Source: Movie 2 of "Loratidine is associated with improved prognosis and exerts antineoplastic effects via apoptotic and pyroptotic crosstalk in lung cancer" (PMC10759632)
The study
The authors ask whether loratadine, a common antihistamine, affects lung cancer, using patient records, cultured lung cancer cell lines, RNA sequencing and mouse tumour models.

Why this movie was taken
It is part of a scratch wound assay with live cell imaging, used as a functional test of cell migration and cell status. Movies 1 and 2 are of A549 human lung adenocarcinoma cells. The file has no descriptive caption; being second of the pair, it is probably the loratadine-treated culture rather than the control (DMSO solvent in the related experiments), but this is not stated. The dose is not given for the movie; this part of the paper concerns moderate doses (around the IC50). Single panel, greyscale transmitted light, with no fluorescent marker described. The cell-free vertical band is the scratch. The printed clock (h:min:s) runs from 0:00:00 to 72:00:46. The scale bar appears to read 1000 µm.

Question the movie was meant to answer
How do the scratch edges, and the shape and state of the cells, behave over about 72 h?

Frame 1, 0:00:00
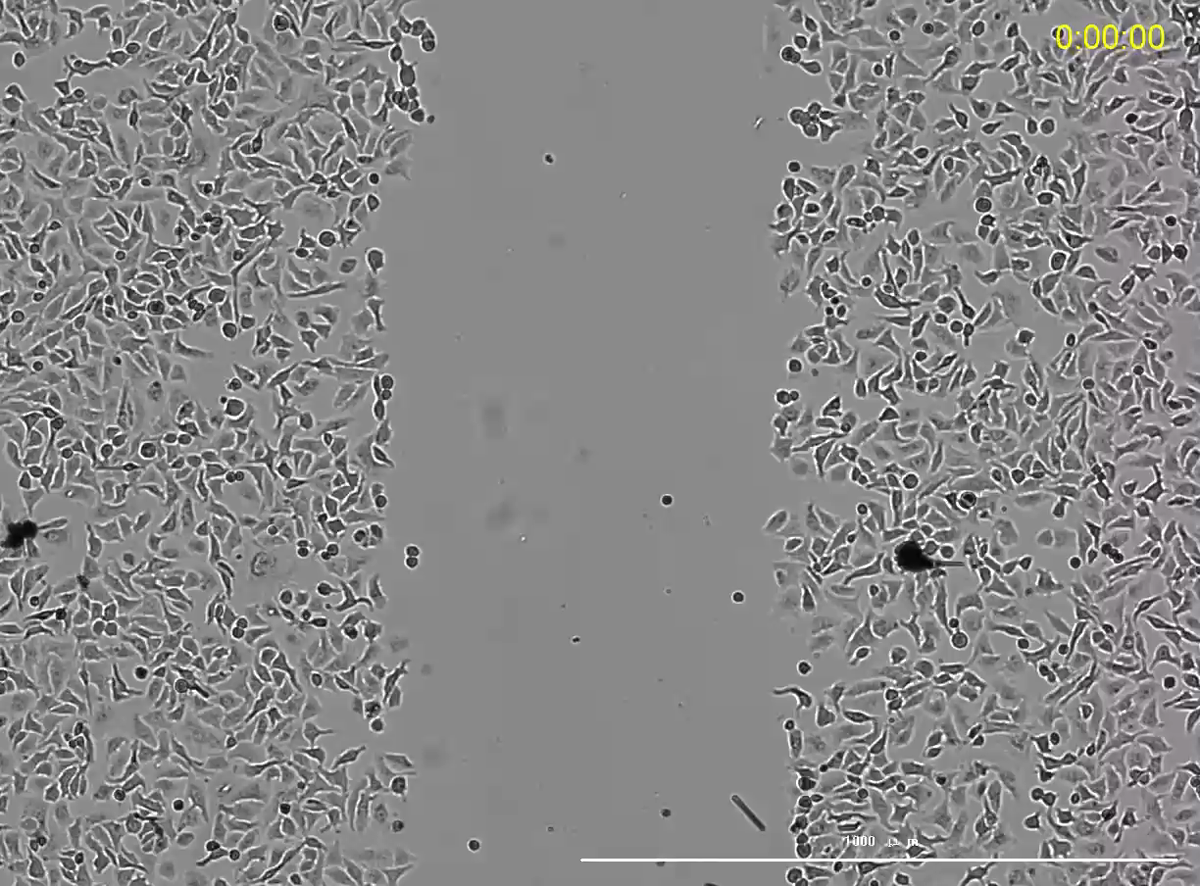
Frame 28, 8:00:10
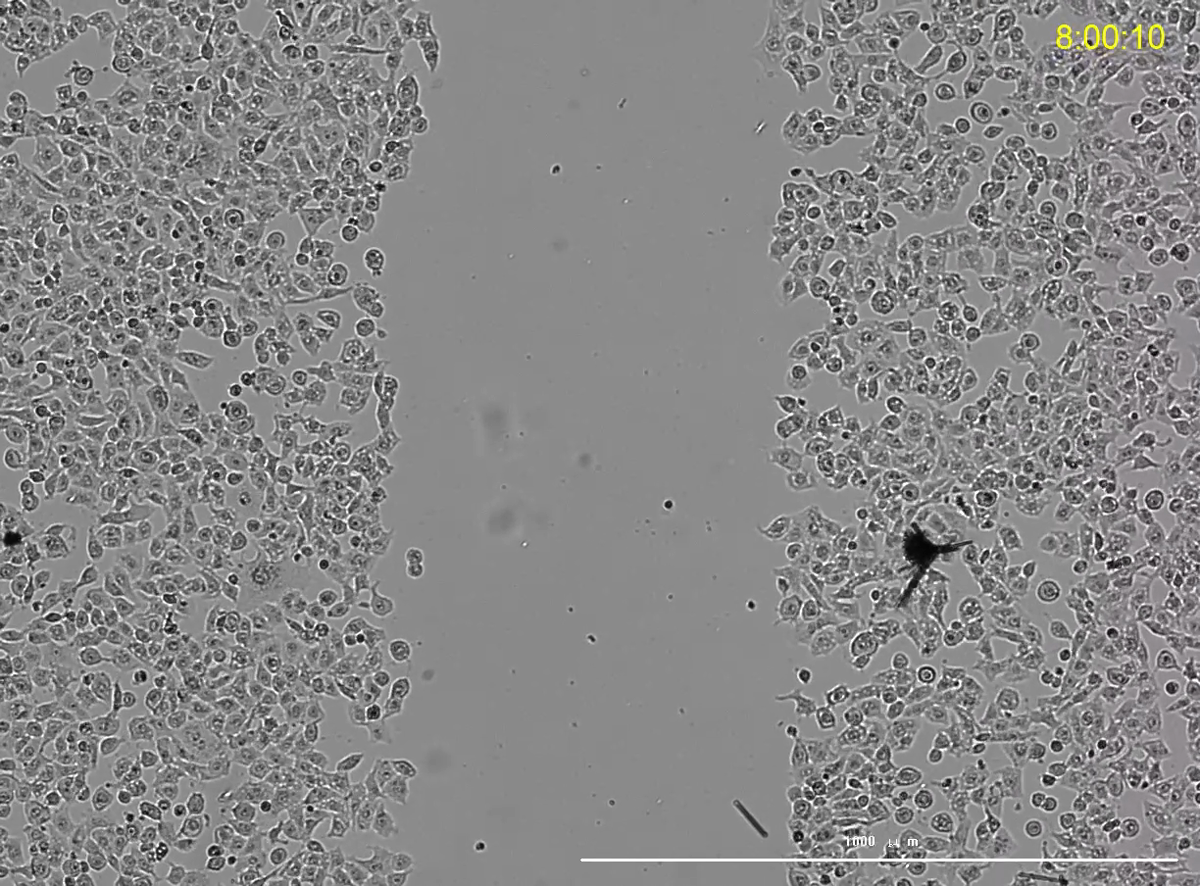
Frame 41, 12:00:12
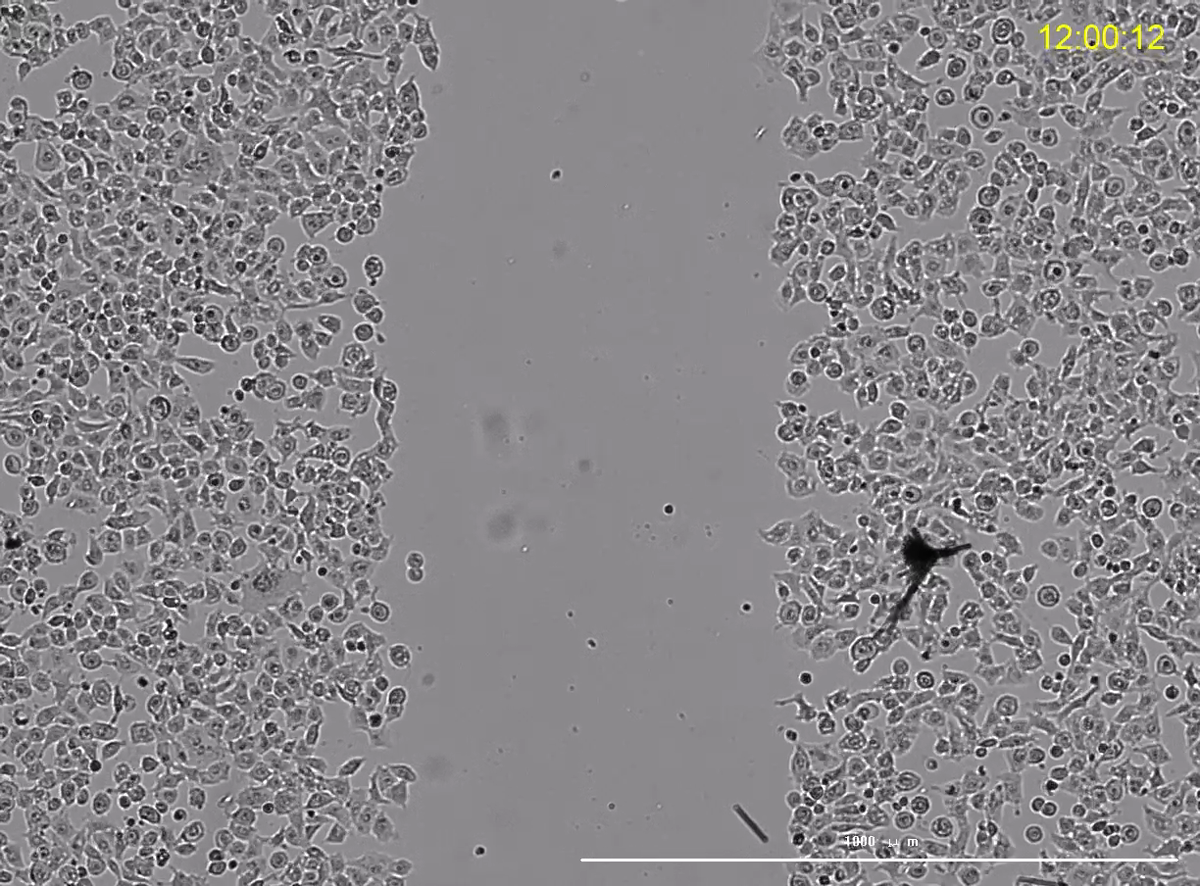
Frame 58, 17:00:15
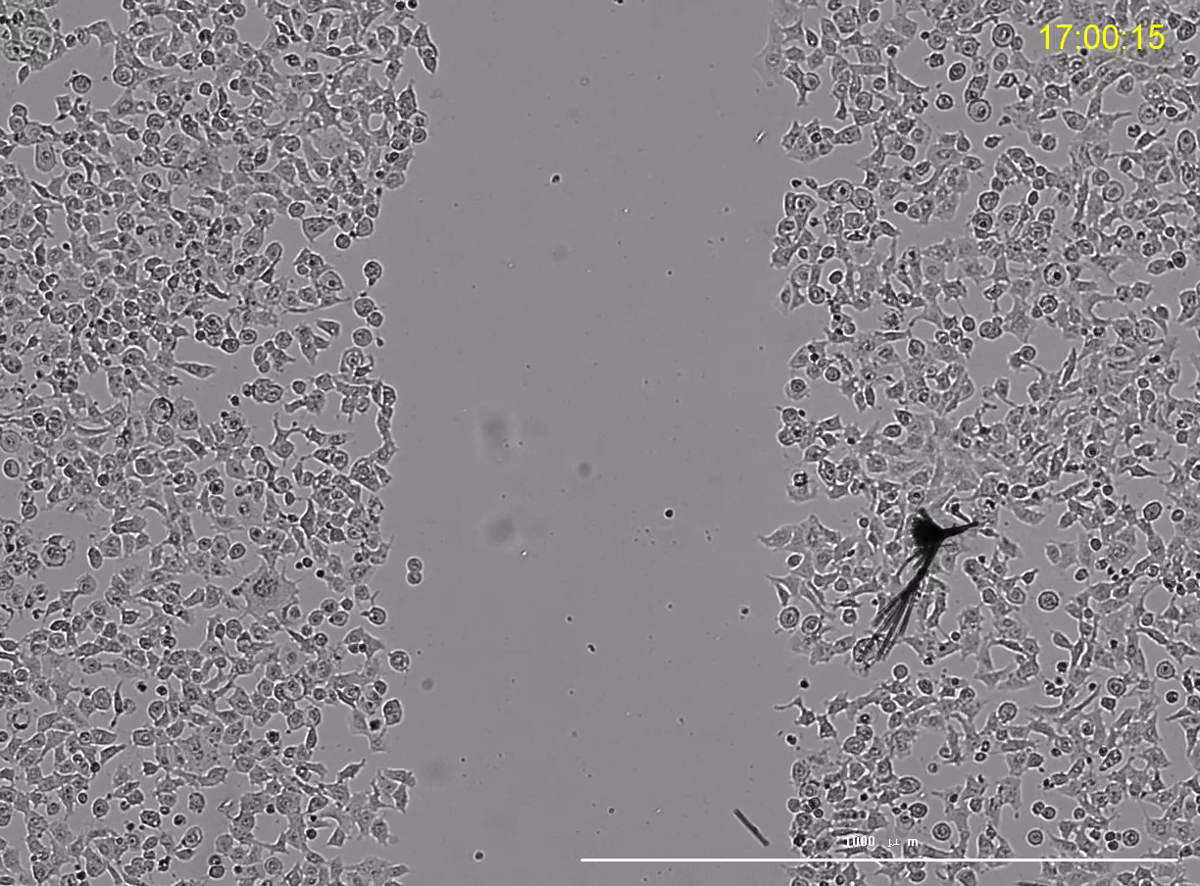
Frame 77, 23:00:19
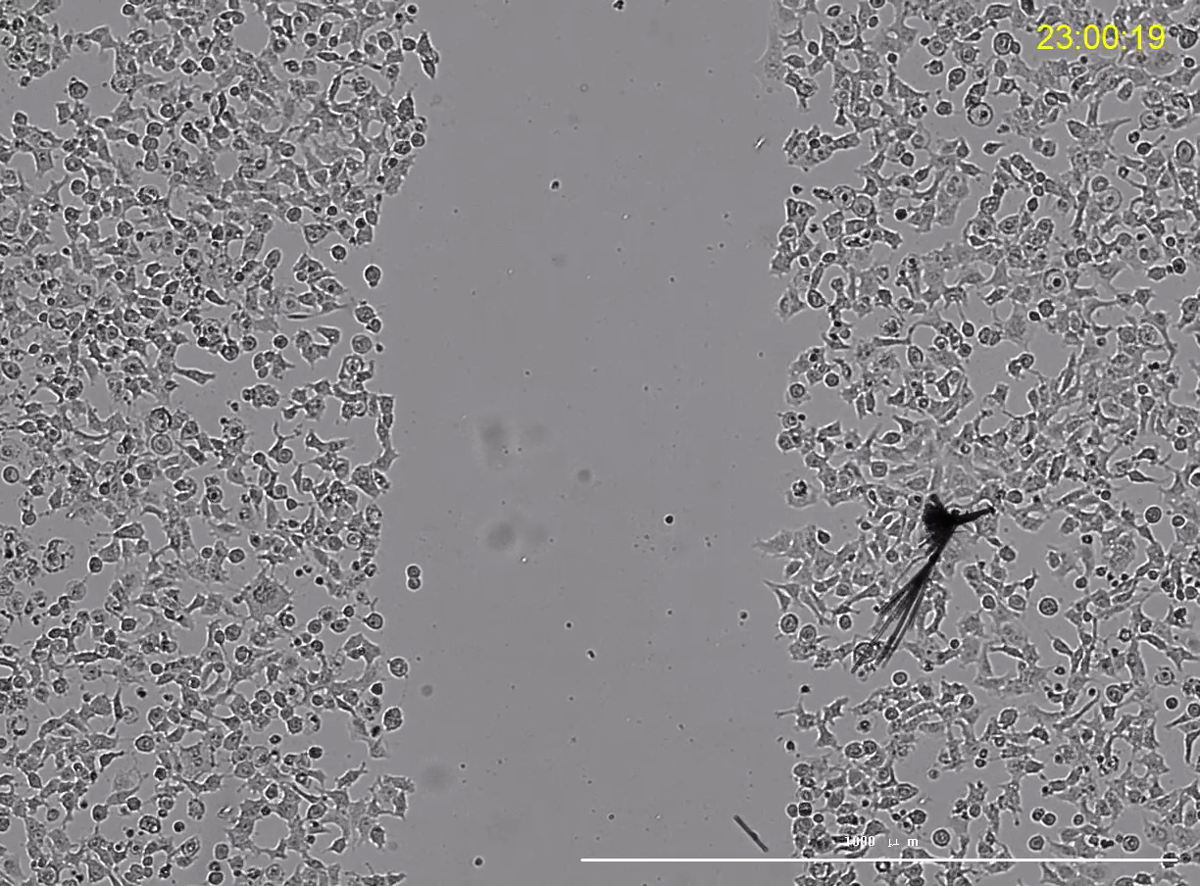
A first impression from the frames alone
One needle-bearing body grows a second arm and fans out while another body shrinks almost to nothing. Over the same 17-18 h one solid grows needles and the other loses nearly all its dark area. Transfer through the medium, for example from a less stable solid form to a more stable one, would explain both. If the material is drug, exposure is set partly by a changing solid reservoir and not by the nominal dose. The companion A549 movie is noted to lack such bodies. Composition is unknown, and the shrinking body could partly drift out of view.

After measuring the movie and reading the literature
One solid grows needles while another shrinks away
In one culture of lung cancer cells given the allergy drug loratadine, one dark solid sprouted needles for about a day while another shrank almost to nothing in place; undissolved drug could explain both, but neither its identity nor any feeding of one by the other was shown.

What these solids are made of was not tested and cannot be from this movie. What is seen is that two bodies, one of each kind in a single field, have opposite fates. Only 78 of 243 frames are distinct, about one per hour. With drift removed, the right-hand aggregate begins with one short needle and does not enlarge for 4 h. A second arm then emerges, lengthens to about 230 um by 21 h and opens into a fan. The body at the left edge falls from 340 px at 2 h to 36 px at 15 h, leaving a small residue. Between 3 and 13 h its centre moves by less than about a pixel, so it did not leave the view. Its larger apparent loss before 2 h is unsafe, because the frame edge and a focus change interfere. A rod in the scratch keeps its length.

The paper's Fig. 2F prints this field as the moderate-loratadine culture, with both bodies at 0 h and only the needle-bearing one later, without comment in the passages found. Needles or rods occur in 2 of 3 treated movies and were not seen in 3 of 3 controls on the frames viewed. The paired growth and loss does not repeat in any of the 5 other movies. In treated PC9 cells a needle reaches into the field between about 9 and 20 h by eye, but the automatic length did not confirm it. Controls do hold small dark particles. The stated IC50, about 13 ug/mL, exceeds a reported solubility probably near 5 ug/mL. Undissolved drug is therefore a likely inference for the needles, less so for the shrinking body, which may be debris.

Transfer from one solid to the other is poorly supported. From 2 to 4 h the left shrinks while the right stays flat. From 15 to 21 h the right gains almost as fast as before although the left is spent. Hourly rates do not correlate, and the left body seems too small to pay for the right, though those volumes are crude. Drug already dissolved may suffice. A minor contribution through the medium is not excluded.

The principle is known: glabridin diluted from DMSO forms growing needles that distort toxicity tests, and loratadine changes solid form readily. What remains new is one uncommented example over living cells. It suggests that the nominal dose may not be the dissolved dose. Raman spectra, cell-free drug wells and filtered-medium assays would settle it.

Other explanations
1. Left body drifted out, or focus or registration artefact: <5% for the loss after 2 h (fixed centroid, rod length constant), but it may explain much of the 0-2 h drop (right body's optical density falls about 40% then).
2. Left body is not drug but a clump of debris or dead cells that breaks up or is cleared: about 30%. For: cells lie against it, a residue remains, it shows no needles, and controls also hold small dark particles. Against: smooth hourly shrinkage, no fragments seen. This rival is compatible with the best explanation, where the shrinking solid is left unidentified.
3. Conversion of a less stable into a more stable solid through the medium (the reader's idea) as a substantial source: about 15%. For: loratadine has two polymorphs and a fast-recrystallising amorphous form. Against: timing, correlation and budget above; the rod keeps its length.
4. Crystals of medium salt, solvent or contaminant: about 15%. Against: no needles in 3 of 3 control movies; but one field per condition and no spectra.
5. Drifting needles assembling rather than growth: about 5% for the main arm, which lengthens from one root; loose bundles do drift in movie 4, and a rod enters the lower left of the main movie by 38 h.

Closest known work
Nearest, PMC12143567 (opened): glabridin in DMSO diluted into PBS forms sharp needles that grow in size and number over 2 h, lowering dissolved compound and confounding cytotoxicity. Same: needle growth of a poorly soluble compound, distorting exposure. Differs, and what is left as new: needles followed for a day over living cells in a loratadine culture, with one other solid shrinking in the same field.
PMC10674291 (opened): loratadine has polymorphs A and B; its amorphous form recrystallises within an hour. Same drug and the chemistry the transfer idea needs; differs: formulation work, no cells, no paired growth and loss.
PMC11819771 (opened by passage search): loratadine on lung adenocarcinoma cells; no precipitate passage returned.
PMC9865978 (not opened, search text only): rifaximin converts from metastable to stable forms.
PMC11262610 (not opened, search text only): low water solubility of loratadine.

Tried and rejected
Drift, focus or edge loss as the whole cause of shrinkage: rejected for 3-15 h, not for 0-2 h. Coupling of hourly loss and gain: not found. Other dark bodies as further dissolvers: the next largest in frame 1 are about 100 px or less, mostly cells or debris, and change with contrast, so no third case was counted. Integrated optical density of the right body keeps rising to about 54 h, against the area plateau; not relied on because cells enter the box. Movie 4 registration fails after frame 62, so later rod and particle values are not used; its automatic needle length showed no increase after 11 h. Core volumes may be inflated by overlapping needles. The automatic dark-object count also flags cells, so it cannot alone prove absence in controls. Text searches for crystals in culture or loratadine crystallisation gave nothing closer.

